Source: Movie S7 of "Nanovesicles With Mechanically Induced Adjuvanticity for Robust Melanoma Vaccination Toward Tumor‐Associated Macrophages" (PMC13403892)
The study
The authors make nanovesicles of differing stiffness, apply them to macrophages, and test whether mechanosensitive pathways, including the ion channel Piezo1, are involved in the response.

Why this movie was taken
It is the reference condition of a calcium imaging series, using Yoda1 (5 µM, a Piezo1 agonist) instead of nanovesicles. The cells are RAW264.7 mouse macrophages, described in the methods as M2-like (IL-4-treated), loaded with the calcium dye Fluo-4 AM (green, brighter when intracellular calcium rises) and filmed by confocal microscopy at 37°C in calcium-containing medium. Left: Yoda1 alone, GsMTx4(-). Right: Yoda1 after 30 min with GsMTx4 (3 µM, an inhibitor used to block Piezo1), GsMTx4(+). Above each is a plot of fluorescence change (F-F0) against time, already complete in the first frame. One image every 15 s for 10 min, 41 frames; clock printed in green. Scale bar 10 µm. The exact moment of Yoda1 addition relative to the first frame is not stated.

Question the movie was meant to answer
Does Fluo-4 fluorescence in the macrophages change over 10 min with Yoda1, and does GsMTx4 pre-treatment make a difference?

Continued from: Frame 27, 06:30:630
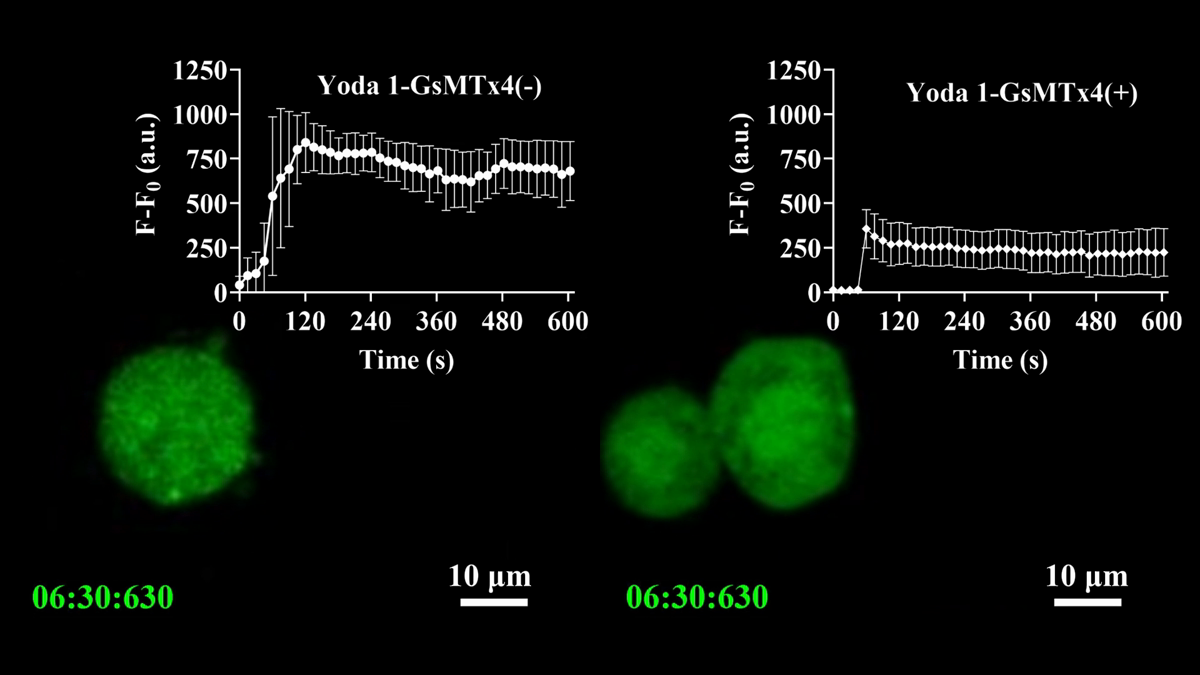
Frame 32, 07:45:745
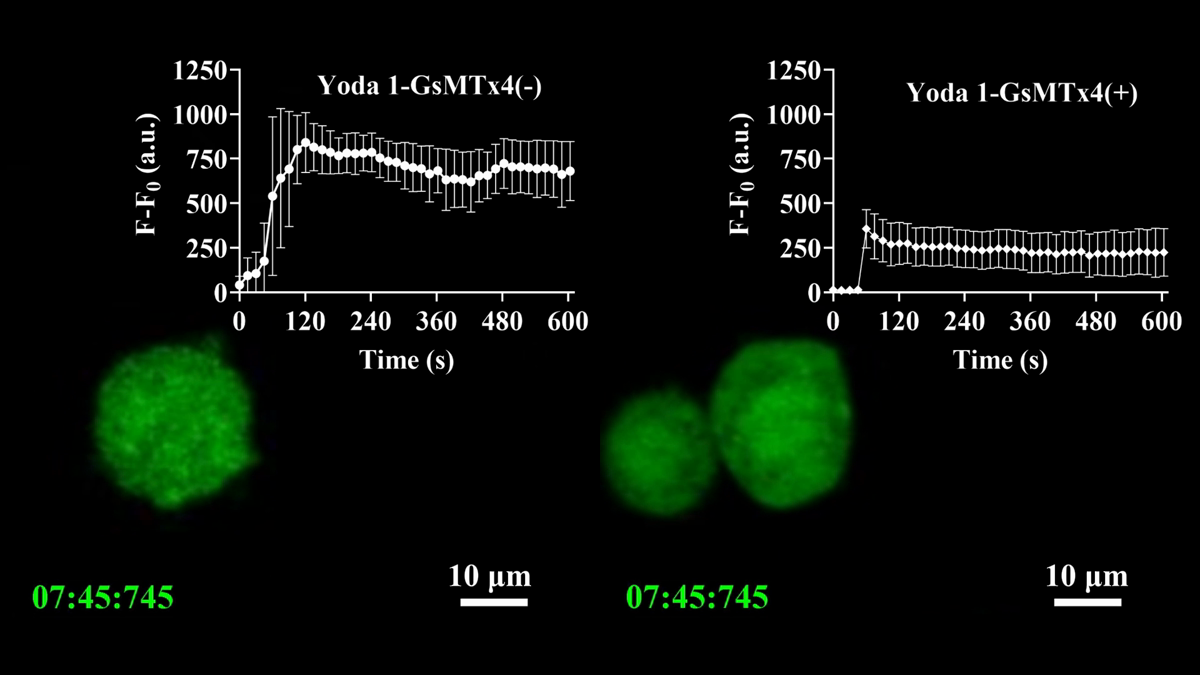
The untreated macrophages stop losing calcium signal and probably begin to regain it: their mean bottoms near 620 at about 420 s, then climbs to roughly 690. A small gain in influx or loss of pumping could do this, since near balance even slight changes shift the level; partial store depletion reopening store-operated channels is one possibility. The rise is well within the error bars, however, and the cell shown stays bright with only its usual flicker, so I would not call it a second response. A focus shift could also produce it.

The shape of the untreated cell is changing more than its calcium. Its profile has spread by about 8% since 165 s, a blunt bulge of a little under 1 µm has formed at one pole, and the tip that appeared at 375 s persists. The older round body shrinks to a tapered point continuous with the cell, favouring a protrusion or attached bleb over a free vesicle. Calcium could loosen or rebuild cortical actin, but nothing here reports actin, and a slow focus drift remains possible.

The GsMTx4-treated pair keeps its brightness, its mean near 210–220 without a comparable upturn, while its profiles continue to contract.

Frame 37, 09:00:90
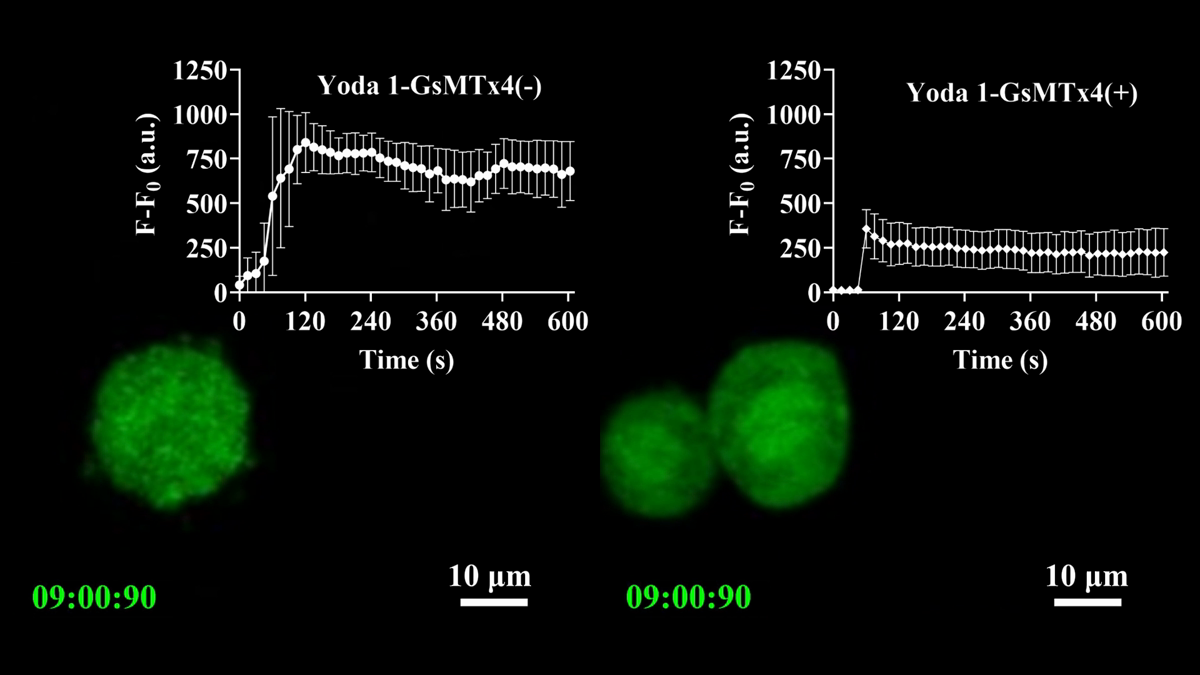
Calcium in the untreated macrophages has settled at a second, slightly lower plateau: the group mean tops out near 720 at 480 s and then holds around 700. The rebound was therefore small and self-limiting, which fits entry and removal finding a new balance better than a fresh wave of release. The cell shown stays bright, with no change beyond its flicker.

Its edge does change. The tapered remnant of the first round body shrinks to a faint tip, the blunt bulge at one pole stays, and dim, thin projections gradually appear at other places around the rim. They could be filopodia or small ruffles, which calcium can influence through actin, or existing ones coming into focus; they look less like spreading blebs.

The GsMTx4-treated mean stays near 210–220, and the pair's brightness barely changes. The larger cell's centre, probably the nucleus, has come to stand out gradually since the early minutes, with no clear step now, so redistribution of dye or focus is more likely than new calcium entry. Its profile is now about 13% smaller than at 165 s, opposite to the slow spreading of the untreated cell. The smaller response remains sustained.

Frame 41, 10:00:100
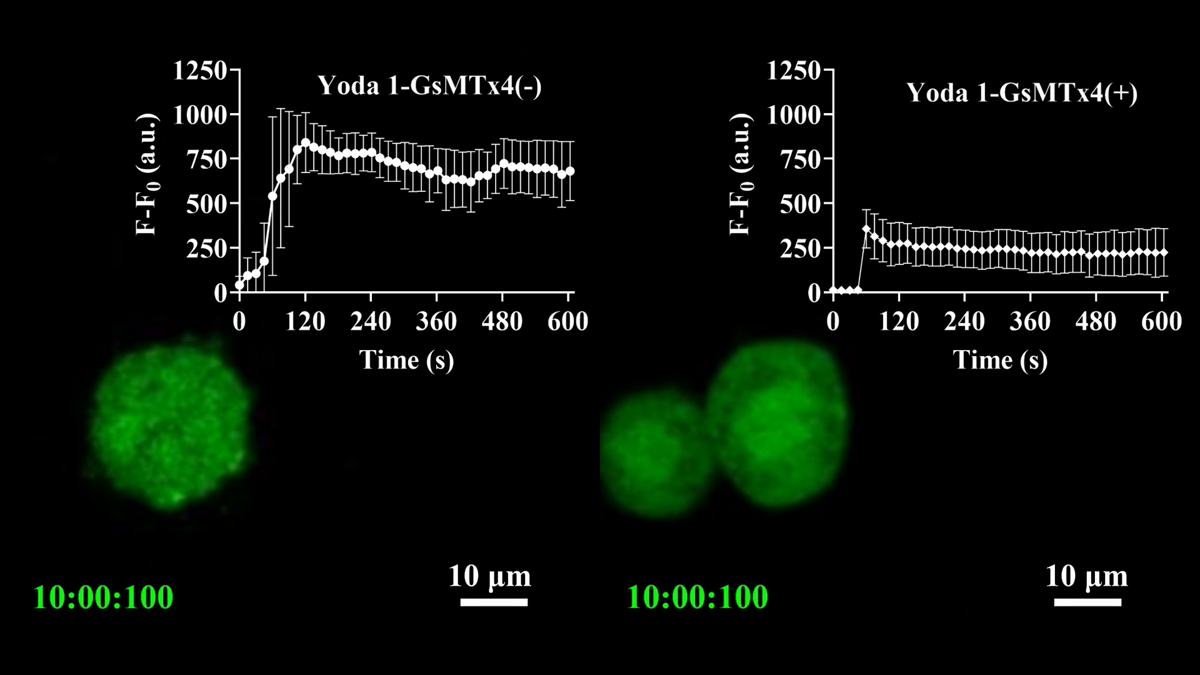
Calcium in the untreated macrophages is still near its late plateau when the recording ends. Their mean dips to about 660 and finishes near 680, around four-fifths of its peak, so entry and removal remain nearly matched after ten minutes. The cell shown stays bright, and its coarser mottling is within its usual flicker. Its profile ends about 10% larger than at 165 s. The bulge and dim projections persist at the same sites with little growth, which favours attached filopodia, ruffles or retraction fibres over passing debris or spreading blebs.

The GsMTx4-treated pair keeps its brightness, roughly 10–20% above its start, with its mean near 225, about a third of the untreated level. Its larger cell ends about 14% smaller in profile than at 165 s, whereas cells given only PBS in the companion recording keep theirs within a few per cent. GsMTx4 pre-treatment therefore goes with a smaller but sustained response that begins at a similar time, consistent with partial block of Piezo1-dependent entry. F-F0 also depends on dye loading, and the treated cells shown started brighter, so the ratio is not a measure of calcium concentration. Without calcium-free or Piezo1-deficient cells, this movie cannot separate Piezo1 entry from store release or other GsMTx4-sensitive channels.

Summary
Resting macrophages keep cytosolic calcium low by pumping it out of the cell and into stores. Yoda1 favours opening of Piezo1, so calcium can enter without an applied force; stores and store-operated channels may add to it. GsMTx4 blunts tension gating of several cationic channels.

The untreated macrophage stayed dim and speckled through 60 s, although its group mean was already rising. At 75 s Fluo-4 brightened throughout the cell, including the probable nucleus, crested at 90 s, and then held a slightly lower plateau to 600 s. Its group mean peaked near 840 at 120 s, dipped to about 620 at 420 s and ended near 680, so entry and removal probably stayed nearly balanced.

The GsMTx4-treated pair started brighter, rose by about a third at 60 s, lost half of that gain within 15 s, and then held about 10–20% above its start to the end. Its group mean fell from about 350 to 225. Meanwhile the untreated profile slowly spread and the treated profiles contracted.

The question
Yes to both parts, but the mechanism is only partly resolved. Fluo-4 rises with Yoda1 alone: compare the untreated cell at 0 and 60 s with 165, 390 and 600 s. After GsMTx4 the rise is smaller: the pair brightens modestly at 60 s and keeps only part of that, and the final group mean is about a third of the untreated one. In the study's PBS recording untreated cells stay within about 25 units of baseline, so the rise is not an effect of filming. The second PBS panel, presumably GsMTx4 although its label repeats (-), drifts to about -60, so the sustained treated response may be somewhat underestimated. The difference is clear in these data and consistent with partial block of Piezo1-dependent entry. It does not prove it, because only three cells are shown, their starting brightness differs, F-F0 depends on dye loading, addition time is unstated, and I saw no Yoda1-solvent, calcium-free or Piezo1-deficient control. Yoda1 can also inhibit the potassium channel Kv1.3, which helps set macrophage voltage and so calcium entry (PMC13688990).

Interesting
First, untreated onset is staggered: the mean climbs from 15 s with wide error bars, while the treated mean jumps in one interval. The untreated cell was displaced several times before 90 s and the pair once, at 45 s, unlike the PBS cells, so the medium was probably disturbed then, perhaps by adding Yoda1. GsMTx4 may remove early responses to fluid disturbance, but the untreated cell shown did not brighten when displaced, and movement itself could widen the early error bars. Confidence is low. Single-cell traces with controlled perfusion and a vehicle addition would test this.

Second, the treated mean peaks at once and decays, whereas the untreated mean builds for about a minute and holds. GsMTx4 may spare a brief component and limit sustained entry. Store release is possible, but in sensory neurons and endometrial stem cells Yoda1 raised no calcium without external calcium (PMC7313462, PMC8998223), so brief entry through incompletely blocked channels is at least as likely. Confidence in the shapes is moderate, in the cause low. Calcium-free medium, thapsigargin, store-operated channel blockers and Piezo1 knockout would separate these.

Third, between 165 and 600 s the untreated profile grows by about 10%, with a bulge and thin projections at its rim, while the larger treated cell loses about 14% and the smaller one rounds up and loses the small projections it began with. Profiles of the PBS cells change by only about 2%. Sustained calcium may remodel cortical actin or alter cell volume, or the optical sections may have drifted. Confidence is low. Membrane and actin markers in z-stacks, with and without BAPTA, across many cells would tell.

